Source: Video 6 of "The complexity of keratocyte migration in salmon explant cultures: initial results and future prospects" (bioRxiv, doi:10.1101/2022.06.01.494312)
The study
The authors place scales from freshly killed farmed Atlantic salmon on glass-bottom dishes, where skin epithelial cells (mainly keratocytes) come off the scales as sheets and as single cells. They film these primary cultures without labels to describe how sheets and individual cells behave, as a model relevant to skin wound healing in fish.

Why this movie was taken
It belongs to the single-field time-lapses near a scale edge, meant to show individual cells and their interactions in more detail than the large tiled overviews. It is one panel of differential interference contrast (DIC, grey) at room temperature; there is no fluorescent marker, and grey shading reflects optical relief, not a specific molecule. No drug or genetic treatment is described; cultures were generally kept in antibiotic-supplemented salt solution. This series was acquired every 5 s; the file has 16 frames with a printed clock from 0 to 750 s, so about 50 s apart. The scale bar is probably 20 µm, as in the matching figure. The field includes part of a cell sheet.

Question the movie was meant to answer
How do the cells in and around the sheet behave over these minutes, and how do their movements and shapes compare?

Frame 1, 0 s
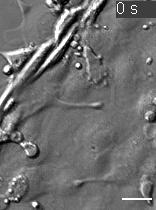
These are salmon skin keratocytes, the epithelial cells that leave a scale and spread over glass much as they would resurface a wound. In fish keratocytes generally, actin polymerisation pushes a broad, thin lamellipodium forward, adhesions grip the substrate, and myosin contraction pulls the cell body and rear along. In a sheet, cell-cell junctions couple these forces, so neighbours move together or strain against each other. With no drug or label, the movie asks how coupled and loose cells differ in movement and shape over about 12 minutes.

At the start, very flat cells seem to cover most of the field, as a smooth, low-relief layer in which individual borders are hard to trace. Along one side the layer rises into steep parallel ridges, probably a folded or contracted sheet margin under tension, although bundled elongated cells could look similar. Beside it, a triangular cell or process is drawn to points, also suggesting pull. Two slender, knob-ended strands lie across the flat layer; they could be cell processes, retracting tails or small folds. Small rounded cells or blebs and a granular, vesicle-studded cell look poorly spread, perhaps detaching or dying. A single frame cannot show which parts are moving.

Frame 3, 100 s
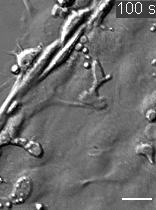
The coupled layer holds its form while single cells on or against it move and reshape. The ridges keep their spacing and contour but shift about 4 µm toward the flat layer, whereas landmarks deeper in that layer move only 1 to 2 µm. So stage drift cannot explain all of it; the margin is probably sliding or contracting. Far beyond that shift, a faint, beaded outline near the ridges becomes a distinct branched cell by 50 s, then advances its broad, ruffled end onto the knobbed strand by 100 s. A compact cell at the opposite side travels roughly 23 µm, becoming spindle-shaped and then broad-fronted with a pointed tail. So not all compact cells are poorly attached or dying. Actin-driven protrusion with myosin-driven rear retraction probably powers both; their form would also fit migrating leukocytes.

The triangular cell stays stretched at 50 s but recoils toward the ridge by 100 s, leaving short spikes that look like retraction fibres. Its adhesions probably gave way under contractile tension, supporting the earlier idea of pull.

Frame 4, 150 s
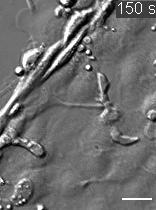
The loose cells are migrating much faster than the ridged part of the sheet. The compact cell seems to cross about 15 µm toward the branched cell in 50 s, becoming a crescent with its blunt front leading and a tapered tail behind. I infer its identity from its heading and its vacated position. The branched cell also advances roughly 10 µm, drawing its forked rear into a lens-shaped lobe joined by a narrow neck to its ruffled front. Such rapid reshaping suggests fast actin turnover with squeezing by myosin, and fits leukocytes better than fan-shaped keratocytes.

The ridge and its attached cells shift about 2 µm toward the flat layer, while landmarks farther across that layer hardly move. Uniform stage drift alone cannot explain this, so local sheet sliding or contraction is likely. The once-triangular cell loses most of its spikes and rounds against the ridge, consistent with continued loss of adhesion.

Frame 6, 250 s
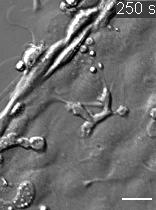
The two loose cells have met, and their combined outline is remodelling far faster than anything else in the field. By 200 s the crescent cell seems to have run into the branched cell. A broad lobe then bulges on the ridge-facing side, and by 250 s it has given way to thin arms with ruffled, knobbed ends pointing several ways. I can no longer assign each arm to a cell; they may be touching or crawling over one another, and fusion is not shown. Competing actin-driven fronts linked by narrow contractile necks would explain this, and still fit leukocytes best.

The upper arm withdraws from the small round bodies, leaving fine fibres, probably retraction fibres. One small body leaves its row by several micrometres along a fibre, so the cell is probably towing it.

The once-triangular cell now bears more fine spikes, so its loss of attachments was not a simple rounding-up. The finger from the lower ridge swings and pinches into bead-like segments, suggesting cortical contraction, while the ridge keeps its form.

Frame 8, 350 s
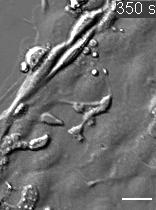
The tangled pair comes apart, and one cell crawls away whole, so this was contact or crawling over one another with no lasting fusion. The knobbed side arm is nearly gone by 300 s, while a broad lobe extends toward the ridge. By 350 s a separate teardrop cell lies about 10 µm farther along, its blunt end leading and its tapered tail behind, resembling the earlier crescent cell, though I cannot prove it is the same one. Its partner stays stretched between its upper arm, still joined by a fibre to the small bodies, and a new forked front. Retracting one arm while extending another probably lets it test directions.

The once-triangular cell loses most of its remaining spikes and becomes a smooth dome, so cortical tension is probably outlasting its adhesions. The finger's round tip elongates without letting go. The ridge and the middle of the flat layer shift by a similar 2 to 3 µm, but the layer's far side moves only about 1 µm and in a different direction, so the layer is deforming as well as shifting.

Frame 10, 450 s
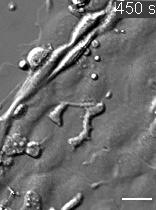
The loose cells keep switching between crawling and pausing to reshape. By 400 s the teardrop cell has lost its polarity and become a compact, spiky body. By 450 s it has a broad end and a narrow stalk meeting the strand that leads to the branched cell. The two are probably in contact again, so the separation in my last note was temporary, though the stalk may only overlie the strand.

The branched cell rounds its lower front into a ruffled lobe, then draws it out into one thicker arm as its side knobs shrink, so protrusions are probably competing. The small body is reeled about 15 µm toward its shortening upper arm, which strengthens the towing idea.

The finger from the lower ridge shortens into a ball, leaving a fine fibre that suggests partial detachment, and the beaded cell at its base breaks up by 400 s into a cluster of round blebs or vesicles. That looks like a cell losing cortical control, perhaps dying. Another elongated cell enters the field within 50 s, so fast migrants are not limited to this pair. The ridge and flat layer shift together by about 2 µm, so the margin gains nothing on the layer here; drift or sliding of the whole layer would look the same.

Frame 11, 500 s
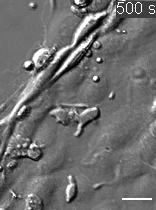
The paired loose cells pull in their long processes and gather into compact bodies. The branched cell's lower arm shortens and thins while the body behind it thickens, so myosin-driven retraction is probably returning cytoplasm from a losing front. Its partner changes from a narrow-stalked wedge to a flatter, spiky body, and ruffled material fills the space between them. This fits renewed contact or overlap, but I cannot trace either border or tell whether they adhere. The thin strand above them persists.

The upper arm also withdraws, but the small body no longer follows it; the gap widens by a few micrometres, so the tether has probably slackened, stretched or broken.

The newcomer advances roughly 10 µm and turns toward the pair as a spindle with a small knob leading. One turn does not establish attraction.

The dome cell and its round neighbour shift about 2 µm more than the ridge and distant flat layer, and the dome narrows against the ridge. Local contraction or sliding therefore probably adds to the drift here.

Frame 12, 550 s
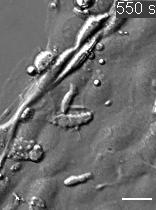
The paired loose cells switch from gathering inward to pushing out in a new direction. Within 50 s a slender body about 18 µm long appears between the cluster and the ridge, its base still touching the cluster and its thin tip toward the ridge. It could be one partner crawling out or a long new arm. What stays behind flattens into a ruffled, spiky lens, and the old lower arm is gone except for short fibres, probably retraction fibres. Losing one front while building another fits actin-driven protrusion with myosin-driven retraction elsewhere.

The small body moves several micrometres toward the cluster again, following its withdrawing end, so a broken tether now looks less likely.

The newcomer lengthens into a rod and swings its long axis well away from the pair, which weakens the idea of attraction and fits exploratory turning.

The ridge and its attached cells move about 2.5 µm toward the flat layer, roughly 0.5 to 1.5 µm farther than distant landmarks do, so local sliding or contraction probably continues at a modest rate.

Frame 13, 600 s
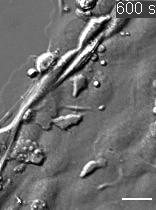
The paired loose cells separate, and the slender body from my last note proves to be a cell crawling out, not a long arm. It now lies free of the cluster, about 10 µm closer to the ridge, and has changed from a rod to a wedge with a broad, thin front toward the ridge and a narrow tail behind. Actin-driven spreading at that front, with myosin squeezing the rear free, would explain both.

The cell left behind tapers toward the ridge's lower side, where a thin, ruffled-edged sheet now appears. It is probably that cell's new lamella, though a neighbour's edge could overlap there. Its opposite end withdraws several micrometres and the small body moves about 5 µm the same way, in line with the persistent strand, again suggesting towing.

The newcomer travels roughly 10 µm, flattening its leading knob into a thin front and tapering behind, so its exploratory turning has given way to polarised crawling. The ridge still moves about 1 µm more than the distant flat layer.

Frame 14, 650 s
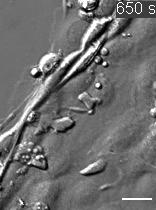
The loose cells drop the polarity they had just built. The wedge cell, which I described as crawling toward the ridge, has moved roughly 13 µm back, away from the ridge and sideways, and now has a narrow waist and several blunt arms. It has either reversed or was already heading that way, so its broad end may not have been a stable front. One arm reaches the strand, where the small body now lies about 8 µm nearer the cluster. The strand itself is shorter than 50 s ago, so the body may be pulled by its recoil as well as towed by a cell.

The cell left behind shortens from just over 20 to about 15 µm. The thin sheet beside it shrinks to a ruffled remnant, which supports that sheet being its own lamella, probably collapsing as contraction outpaces actin assembly.

The newcomer barely travels, but its thin front thickens into a broad-ended cone, probably as cytoplasm moves forward. The ridge and dome keep their form and shift 2 to 3 µm while landmarks deep in the flat layer move less than 1 µm, so the margin is sliding or contracting locally.

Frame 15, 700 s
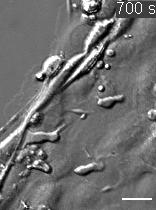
The two former partners diverge, each moving about 14 µm away from the other. The cell left behind reverses its collapse, lengthening from about 15 to over 20 µm as a broad, thin end spreads to the ridge. Its opposite end also advances by more than 10 µm, so the whole cell crawls as well as stretches. That end rounds into a knob trailing a fine process toward the strand, probably a retraction fibre. Renewed actin assembly toward the ridge, with myosin drawing in the rear, would explain this.

The former wedge cell pulls in its arms, becomes a slender rod and moves farther from the ridge, so its reversal was real. It also leaves the small body, which moves about 6 µm the opposite way. That argues against this cell towing it now. The body keeps close to the end of the shrinking strand, so recoil of the strand is the likelier pull, with the other cell's process also possible.

The newcomer's tapered end becomes blunt as its broad end thins, and it shifts a few micrometres, suggesting reversed polarity. The ridge and dome move 2 to 3 µm, against 1 to 2 µm in the distant flat layer, supporting continued local contraction or sliding.

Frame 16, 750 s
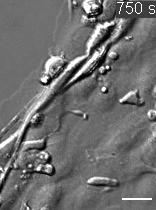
The loose cells keep separating, each reshaping within 50 s while the ridge keeps its form. The cell at the ridge shortens from over 20 to about 15 µm, giving up its knobbed end. A fine, winding fibre now runs from that end to the strand, probably membrane left as myosin drew the rear in. Its bends suggest it is slack or pinned, so strong towing now looks unlikely; the small body shifts only 1 to 2 µm, much like the round bodies beside the ridge. It rests at the end of the strand, now only about 8 µm of distinct thickening, so it settles as the strand nears the end of its shortening.

Of the two free cells, the one nearer those round bodies moves about 15 µm farther away and broadens from a rod into a pointed triangle, suggesting competing fronts. The other glides about 13 µm and becomes a smooth rod, leaving fine fibres behind. Both still fit leukocytes better than keratocytes.

The upper ridge and dome move about 1.5 to 2 µm while distant landmarks shift less than 1 µm, which supports local sheet sliding or contraction. The dome sprouts fine projections, so its surface remains active.

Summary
A coupled, slow epithelial sheet shares this field with a few fast, shape-changing loose cells. The loose cells probably move by actin-driven protrusion with myosin squeezing the rear forward. In the sheet, junctions and adhesions probably hold such forces as tension, which would account for its persistent ridges.

By 100 s, a triangular cell recoiled against the ridge, and it later rounded into a dome. Two loose cells met by 200 s and became a branching tangle at 250 s. One left at 350 s, probably regained contact at 450 s, and the pair had separated again by 600 s. By 750 s, one lay against the ridge and the other was moving away. A third cell entered at 450 s and alternated between turning, crawling and pausing. At the lower ridge, a beaded cell broke into a cluster of blebs by 400 s. The upper strand shortened from about 28 to 8 µm, mostly after 500 s.

Over the whole series the ridge shifted about 23 µm toward the flat layer. The shift faded with depth: 16 to 18 µm at the lower strand, 13 µm at a speck and about 9 µm, partly in another direction, near the far side. Stage drift would move all of these alike, so the margin is retracting or sliding inward and the layer behind it is being compressed. Some common drift cannot be excluded.

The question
The movie answers it partly. Loose cells often cover 10–15 µm in 50 s, yet pause at times, and switch among rods, wedges, branches and rounded forms (250, 500, 600 and 750 s). The ridge moves about 1.5 µm per 50 s, or 0.7 to 1 µm relative to the deeper layer, and largely keeps its form, while cells at its edge bead, bleb or round up (0, 250, 400 and 750 s). Contact between loose cells is brief, with no lasting fusion shown. Cell identities stay uncertain: fish keratocytes elsewhere crawl at about 10 µm/min, similar to neutrophils (PMC6050267), so shape rather than speed suggests leukocytes. Frames 50 s apart lose borders within the tangle, and faint borders in the flat layer limit comparison of its cells.

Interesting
1. The loose cells may be leukocytes patrolling over the epithelium. Their branching, repeated repolarisation and lack of a stable fan-shaped front support this; I am moderately confident. Zebrafish epidermis holds T cells and Langerhans cells, but in scale explants the Langerhans organising centre, which moves with the cell body, averaged only 1.3 to 1.8 µm/min (PMC12516128), so a faster leukocyte type seems likelier here. Leukocyte and keratin markers could test it, and z-stacks would show whether they crawl above or below the sheet.

2. A small round body moves with a loose cell's withdrawing arm between 250 and 450 s, about 15 µm in the last 100 s, then pauses. From 550 s it travels to the end of the shortening strand and stops there by 750 s, even as a cell it touched leaves the other way. Towing by a cell may therefore give way to pull from the recoiling strand. Confidence is low to moderate. A membrane dye with the original 5 s frames, or laser cutting of the fibre, could test it.

3. The ridge is probably the thickened edge of a retracting sheet. It moves most, the layer behind it shortens, and fine straight fibres, probably retraction fibres, lie on the almost featureless ground it leaves from about 150 s. Confidence is fairly high for the inward movement and low for mechanism. Fixed substrate markers would remove drift; actin and myosin labels, blebbistatin or traction microscopy could test contraction.

